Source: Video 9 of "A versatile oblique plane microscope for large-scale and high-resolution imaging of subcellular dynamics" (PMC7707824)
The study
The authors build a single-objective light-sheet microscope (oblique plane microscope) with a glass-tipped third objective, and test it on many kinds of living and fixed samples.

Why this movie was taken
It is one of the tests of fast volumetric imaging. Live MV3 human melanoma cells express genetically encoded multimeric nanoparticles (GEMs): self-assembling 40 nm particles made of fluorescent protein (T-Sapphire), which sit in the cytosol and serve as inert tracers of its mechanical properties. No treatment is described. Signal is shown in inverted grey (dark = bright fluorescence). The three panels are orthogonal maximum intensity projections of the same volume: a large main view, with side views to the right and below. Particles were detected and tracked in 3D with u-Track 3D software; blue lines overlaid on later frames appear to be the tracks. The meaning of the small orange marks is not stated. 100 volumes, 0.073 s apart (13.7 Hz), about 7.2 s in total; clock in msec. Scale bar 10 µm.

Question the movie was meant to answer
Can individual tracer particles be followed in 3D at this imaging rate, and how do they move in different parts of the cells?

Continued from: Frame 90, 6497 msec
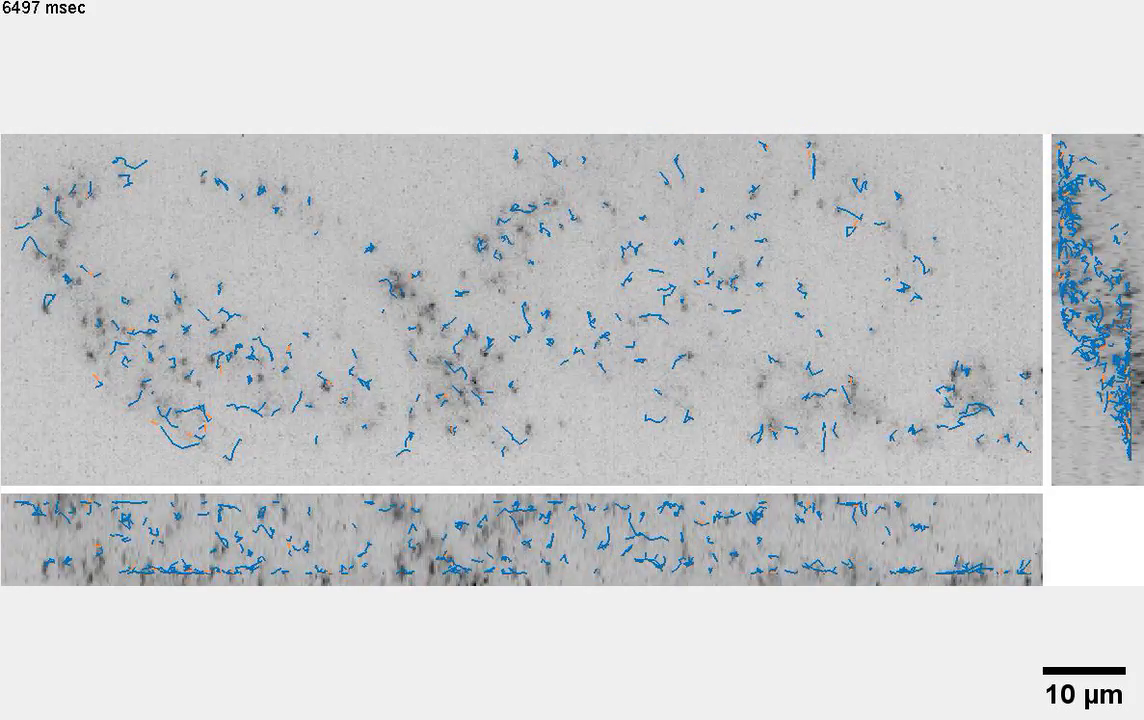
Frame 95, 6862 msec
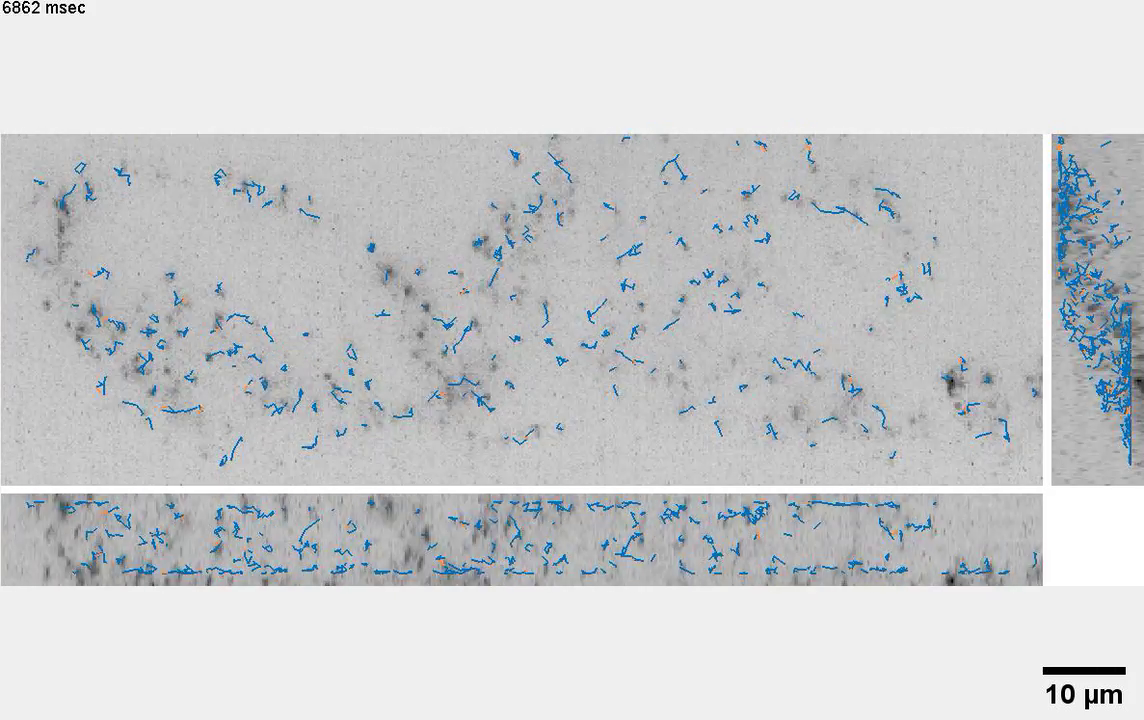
The GEMs keep mixing locally by thermal motion, and the patch at the right-hand cell's lower edge now thins. Its signal has fallen by about a third since 5.7 s, so the earlier gain is partly reversing, as particles spread or leave through the volume's lower boundary.

In the far-right patch, a very dark group becomes prominent by 6570 msec and is still there at 6862 msec, lying at the volume's lower boundary in the side views. It is not one fixed spot: two or three dark spots within a few micrometres separate and merge again from volume to volume. Several particles crowding in the same place therefore fit better than a single aggregate, and a small pocket may help keep them together. A similar dark spot sat at the cluster's upper left edge around 2920–3066 msec, so such gatherings are not rare.

In the upper part of the right-hand cell, a nearly straight path lengthens over a few volumes to about 6–7 µm along the volume's upper face. That is too far for ordinary GEM diffusion or a typical motor, so mislinks are likely. The curved path at the lower left persists with little extension, then vanishes, so it shows no sustained transport. The oval's upper interior stays clear.

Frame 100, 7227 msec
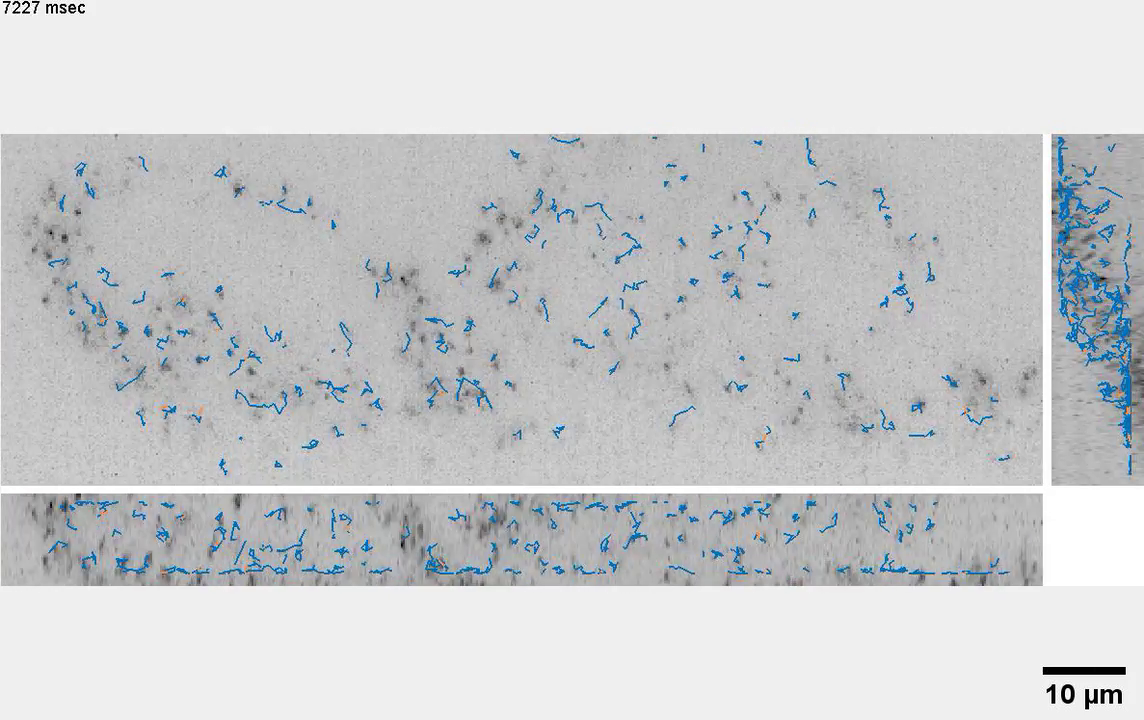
Most GEMs finish the movie still mixing by local random motion, and the dark group in the far-right patch disperses. It has faded by 6935 msec and becomes several paler spots by 7227 msec, so chance crowding is likelier than a lasting aggregate, although an aggregate could have left through the volume's lower boundary.

The long path in the upper right-hand cell shortens, then vanishes. Below the oval, one path doubles back into a narrow loop, as random motion allows, while another reaches about 6 µm along the lower boundary, where mislinks are likely. At the oval's outer left edge, separate GEM spots stand out but carry few tracks.

A minority of particles have not mixed at all. The spot on the oval's upper rim and the one in the upper right-hand cell are still where they were seconds ago, probably tethered, caged or aggregated.

Over 7.2 s the band, the cluster and the oval's clear upper interior persist, but the upper rim has lost about half its GEM signal, and a new patch at the right-hand cell's lower edge filled and then partly emptied. Many GEMs can be followed briefly in 3D, but crowding limits linking, and these short tracks alone cannot establish regional differences in cytosolic mechanics.

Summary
GEMs are inert 40 nm particles that thermal and metabolically driven agitation moves through the crowded melanoma cytosol, so their paths sample local crowding and barriers. At 0 msec they form a band around a nearly empty oval and a dense cluster beside it. By 438 msec, short, kinked tracks point in many directions without shared drift, as expected for diffusion. Over 7.2 s most particles mix while the band and cluster keep their place and the oval's upper interior stays almost clear. The layout does change in two places. The oval's upper rim loses about half its GEM signal by 3869 msec, and a patch at the right-hand cell's lower edge fills from about 1.5 s, is fullest between about 4.4 and 5.7 s, then partly empties. Dense clumps loosen and regain tracks, as at the cluster's lower edge by 4599 msec, so sparse tracking there reflects crowding more than immobility. Extended paths stall, loop or vanish; many probably contain mislinks, and none shows sustained transport. Very dark spots, as at 5694 msec and 6570–6862 msec, break up again, favouring chance crowding. A few particles hardly move for seconds.

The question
The movie answers this partly. GEMs can be followed in 3D for short periods: at 1606, 3431, 5329 and 7227 msec, tracks run through the volume's depth in both side views, especially where particles are sparser. Linking is unreliable in dense regions, as at the oval's outer left edge at 1606 and 7227 msec, and many tracks lie flat along the volume boundaries, where depth is truncated. Most motion looks local and undirected in every region, and the spot pattern changes at least as quickly in dense regions as in sparser cytosol. Particles differ from one another more clearly than regions do: a rim spot and one in the right-hand cell stay within a few tenths of a micrometre for seconds, while a rim neighbour moves about 2.5 µm in 438 msec. Links are longer where particles are denser, as mislinking would produce, so regional differences in mechanics are not established; that needs displacement analysis with localisation and linking errors measured.

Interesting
First, GEMs spare the oval's upper interior throughout. I am confident of a lasting barrier or gap but not of its identity: at about 35 by 13 µm the oval is longer than the roughly 19 µm nuclei of another melanoma line in the same study. Nuclear-envelope and plasma-membrane markers would separate a nucleus from a gap between cells.

Second, the upper rim holds both a nearly stationary particle and one that advances along the rim before stopping by 4234 msec. Tethering, caging or aggregation could explain the first and a surface limiting motion across the rim the second; confidence is moderate for the first and low for the second. Sparser labelling, an envelope marker and simulated diffusion in the measured geometry would test this.

Third, the patch at the right-hand cell's lower edge gains several times its early signal, almost only at the bottom of the imaged depth, while the far-right patch at the same depth stays steady. That argues against a shift of the whole sample. Cytosolic flow, a bulging cell surface or diffusion from outside the volume could each supply it; MV3 cells in the same study carry many small blebs. The change is secure, the cause is not. A membrane marker and a deeper volume would help distinguish these.

